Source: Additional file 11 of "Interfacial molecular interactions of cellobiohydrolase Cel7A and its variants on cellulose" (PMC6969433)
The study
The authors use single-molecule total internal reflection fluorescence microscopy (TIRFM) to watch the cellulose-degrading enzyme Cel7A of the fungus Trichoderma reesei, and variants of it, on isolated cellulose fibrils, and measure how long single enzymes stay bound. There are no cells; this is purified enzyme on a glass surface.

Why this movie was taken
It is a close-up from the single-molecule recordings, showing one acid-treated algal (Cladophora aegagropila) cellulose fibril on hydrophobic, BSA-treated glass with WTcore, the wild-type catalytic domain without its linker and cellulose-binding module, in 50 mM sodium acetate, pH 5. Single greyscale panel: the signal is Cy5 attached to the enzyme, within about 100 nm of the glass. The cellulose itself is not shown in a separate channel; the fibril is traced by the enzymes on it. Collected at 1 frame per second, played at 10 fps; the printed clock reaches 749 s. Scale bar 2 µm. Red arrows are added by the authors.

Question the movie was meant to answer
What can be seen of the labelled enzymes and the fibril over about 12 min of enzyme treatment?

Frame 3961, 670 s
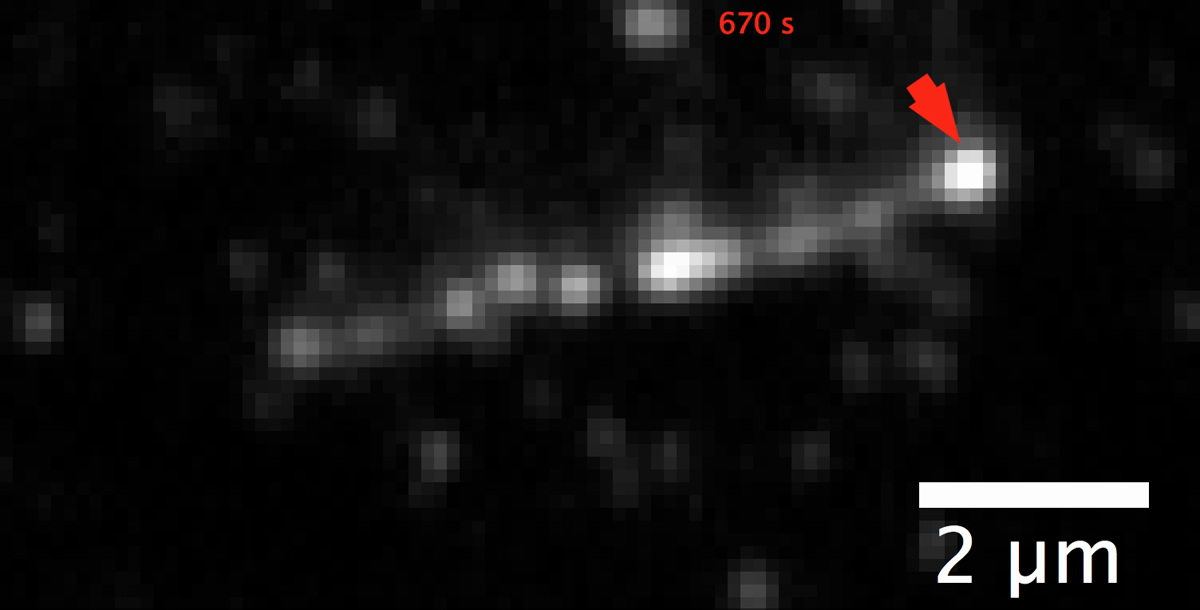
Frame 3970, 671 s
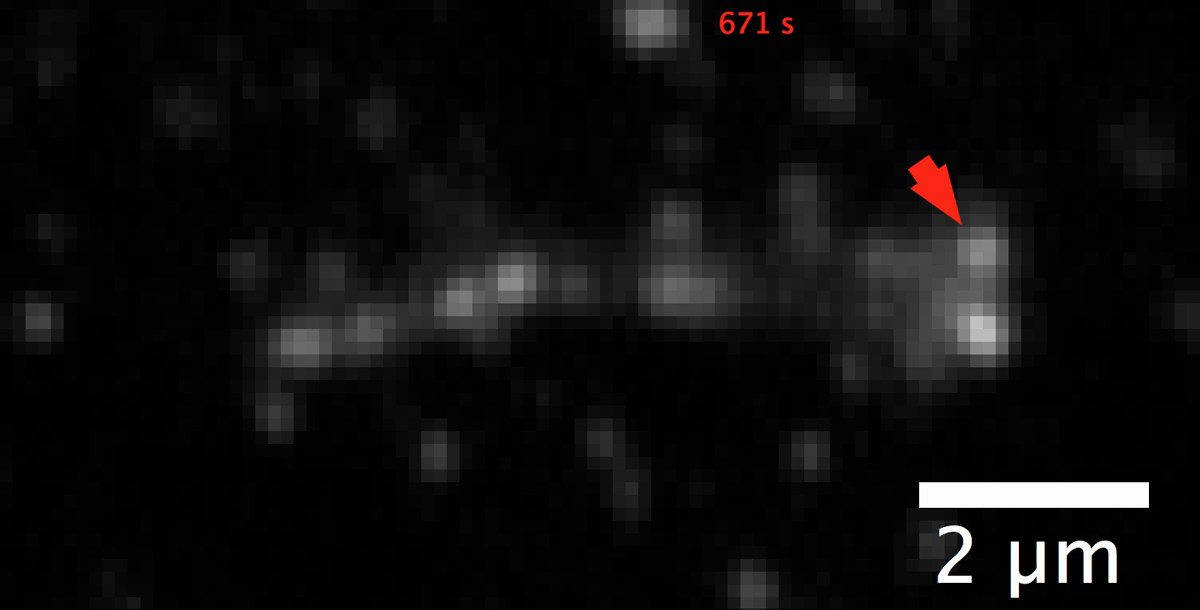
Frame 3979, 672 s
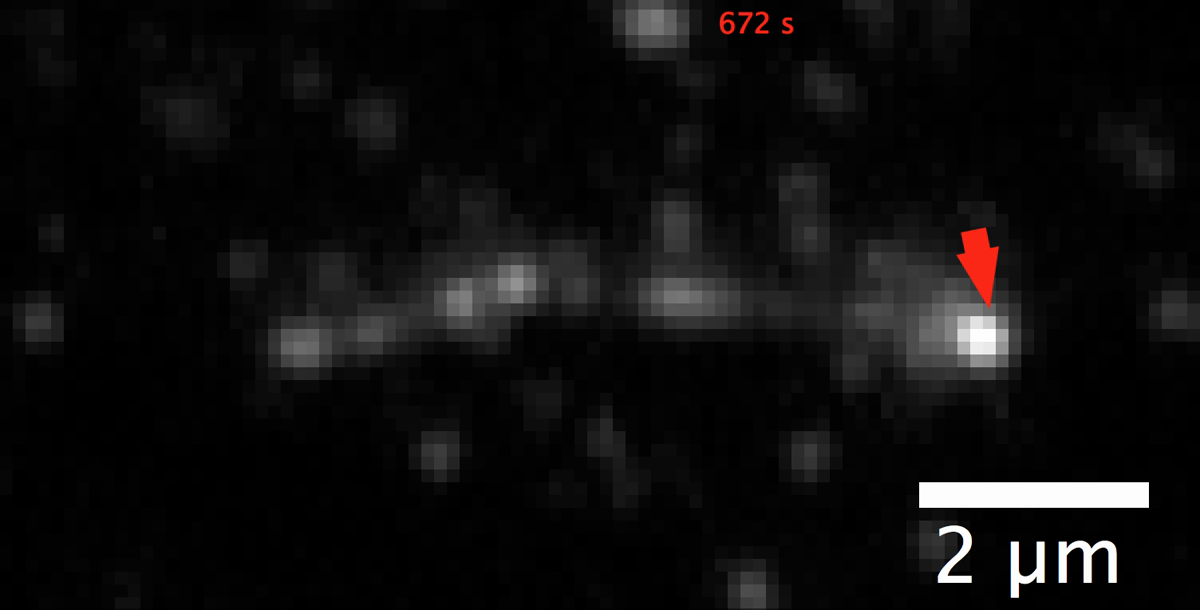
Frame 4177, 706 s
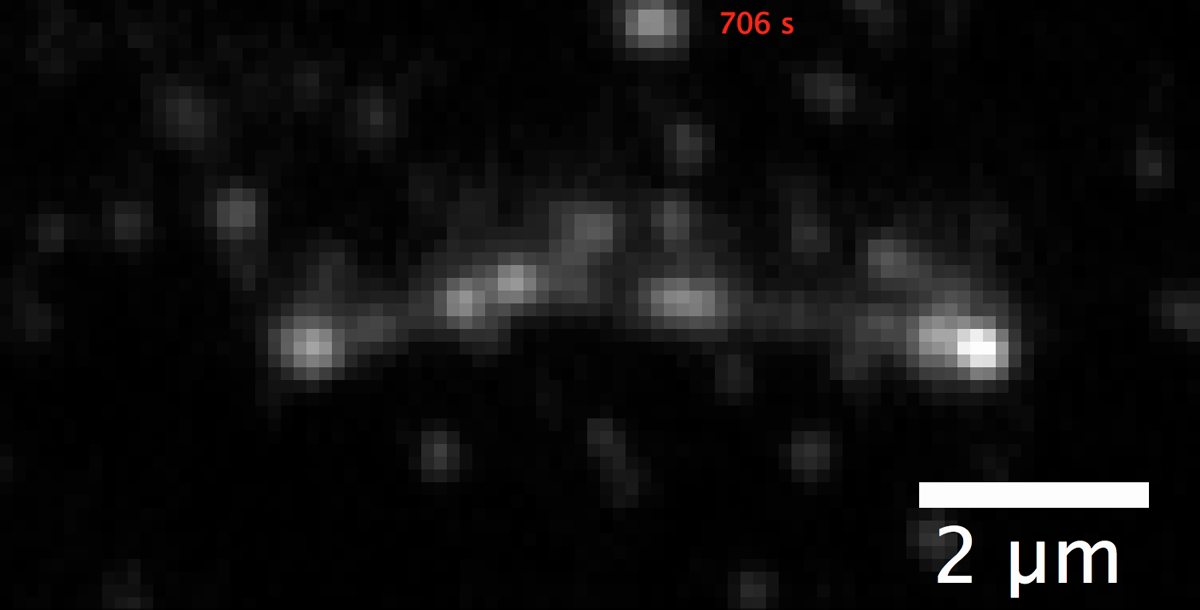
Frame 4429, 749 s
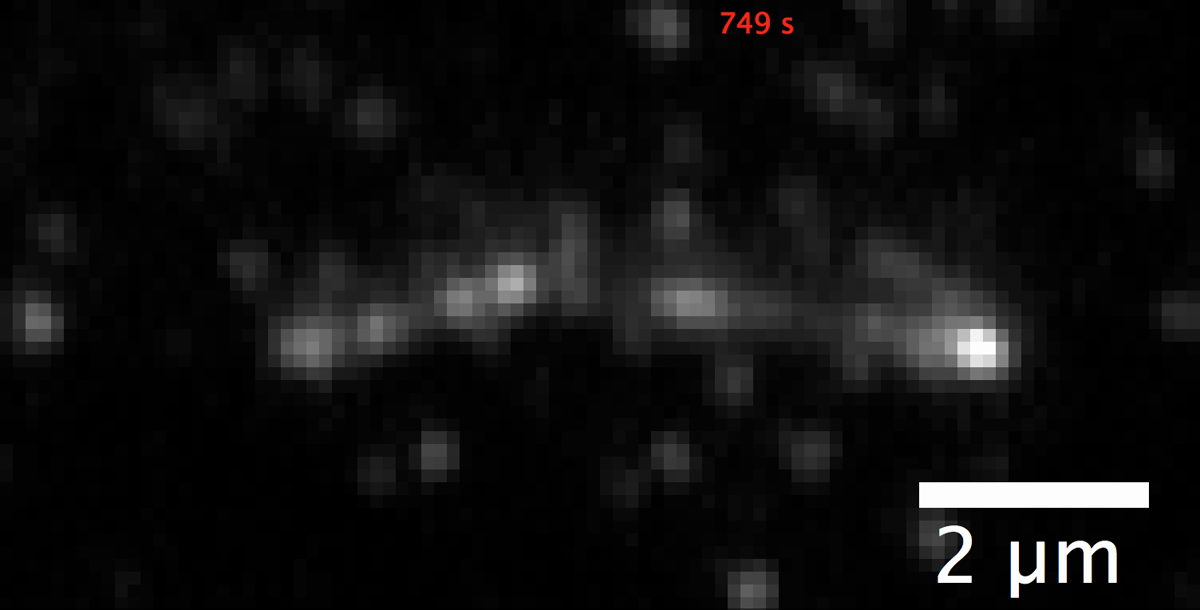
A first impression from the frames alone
A stationary upright rod of signal remains where the cluster right of centre used to be. Seen: from 10 s a faint lobe rises above the cluster right of centre. When the arm leaves at 671 s, an elongated patch about 0.7 µm long stays at that place, crossing or touching the arm's old course, and it is still detectable at 672, 706 and 727 s and faintly at 749 s. The notes describe a stationary lobe above the core and a stationary side branch, but not this third remnant. Inference: the arm may have lain on several short, surface-held pieces of cellulose, and some of its bright clusters may have been crossings where enzymes on two objects overlap. Alternatively, strips of microfibril peeled off the arm and stayed on the glass. Either would make the clusters and the sudden release a matter of contacts as well as hydrolysis.

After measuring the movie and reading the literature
Spots left behind were there all along
When one cellulose fibril jumped sideways on glass, two small fluorescent spots stayed at its old position; the upper one had flickered at that place since the start of the movie, so it was not peeled off by the jump, while the lower one cannot be dated.

What is missing comes first: no cellulose channel or AFM exists for this place, so what holds the remnant is untested. Everything below concerns one remnant, one fibril and one swing.

Cel7A catalytic domains light up a fibril lying on glass. At 671 s its right arm swings down, which the authors call a kink. The first reader saw an upright rod left where a bright cluster had been, and suggested that the arm had lain across short pieces of cellulose, or that strips had peeled off.

The remnant is real. Averaged over 676-749 s it measures 0.71 x 0.31 um and stands about 84 degrees to the old arm. It lasts to the end and flickers, so it is not a blended frame. It is better described as two diffraction-sized sites 0.37 um apart than as a uniform rod.

Did it exist before the swing? Mapping which pixels flicker together gives a compact spot at the upper site, within 0.4 pixel, in 6 of 6 windows from 10 to 749 s. This is not the seed finding itself: 23 of 24 shifted seeds return to it, and 0 of 30 fits elsewhere along the arm's flank show the like. The upper site was there before and survived the swing. Peeling is rejected for it. The lower site was hidden under the arm and cannot be dated.

Two glass-bound enzymes and a short crossing fibril remain about equally likely. WTcore binds glass abundantly, and a pair somewhere in the vacated band has a chance of about one in four. Against that, off-fibril pairs this close are few: one pair, in two of four windows. The two sites seemed to flicker together (r 0.44), but after unmixing this was not significant, and empty control positions did as much.

The wider claim, that bright clusters are overlaps, mostly fails. The sites explain most of this cluster's small excess just before the swing, but not the brighter cluster of 100-540 s. The brightest cluster travelled with the arm. Whether contacts held the arm cannot be judged.

It repeats in 0 of 1 testable movie: the second kink exposes no new remnant. A swing search in files 3-5 was not specific.

Figure 9 shows the patch without comment; Figures 2-4 show crossings and background binding as ordinary. Peeling by CBH I and cross-strands as possible obstacles are in print. What is left is a caution: signal left behind by a moving fibril should not be read as torn-off cellulose without checking that it was there before.

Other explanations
(a) Strip peeled off at the swing: <0.05 for the upper site; about 0.1 for the lower site alone, which was hidden.
(b) Frame blending or ghost: <0.01; it lasts 75 s and flickers.
(c) One glass spot: rejected (BIC 293 against 102).
(d) One enzyme hopping between two sites: unlikely; the unmixed correlation is weakly positive or null (0.09-0.26), never negative. Hopping faster than the 1.36 s sampling is untested.
(e) Bright clusters are crossings: not supported in general. The brightest cluster, 1 of the 2 followed, moved with the arm from (53,20) to (53,23) at the same arc length, though a separate lobe stayed at (52,17).
(f) Loss of contacts released the arm: cannot tell. A local step down at 560 s precedes the swing by about 110 s, but 13 steps up and down occur before the swing.

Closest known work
Nearest: PMC6969433 (source, opened by passages and figures): same movie and patch in Fig. 9b,c, WTcore on glass, crossing fibrils in AFM. Left as new: only that the patch is two sites and that the upper one predates the swing.
PMC8390518 (opened by passages): TIRFM of TrCel7A on bacterial cellulose; suggests a cross-strand could block an enzyme; negligible glass binding there. Differs: no fibril swing in the passages read.
PMC4828794 (opened by passages): AFM of CBH I peeling material from pretreated poplar cellulose over hundreds of minutes. Differs: peeling does not fit the upper site.
PMC5815216 (opened by passages): AFM; TlCel7A alone caused no ribbon separation. Different enzyme and substrate.
Other hits read as abstracts only.

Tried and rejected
Results against or not helping my reading: common flicker of the two sites (r 0.44) first suggested one shared support, but was not significant after unmixing and controls reached 0.40. Chance tests for the vacated band were not significant (0.14, 0.24) and rest on a hand count of about 27 spots over about 3200 px2; the automatic count was 14-24. One shifted seed of 24 failed. The covariance has a weak tail at the lower site (3-6 units at rows 18-19), so the upper flicker map is not perfectly isolated. Step localisation could not separate arm from remnant. Absence of this cluster from the new arm is not decisive, as the arm valleys dimmed about twofold. Swing search in files 3-5 was not specific. Rejected: line model; lobe as pure spill-over from the cluster. Saturation affects the tip and central cluster, not the patch.

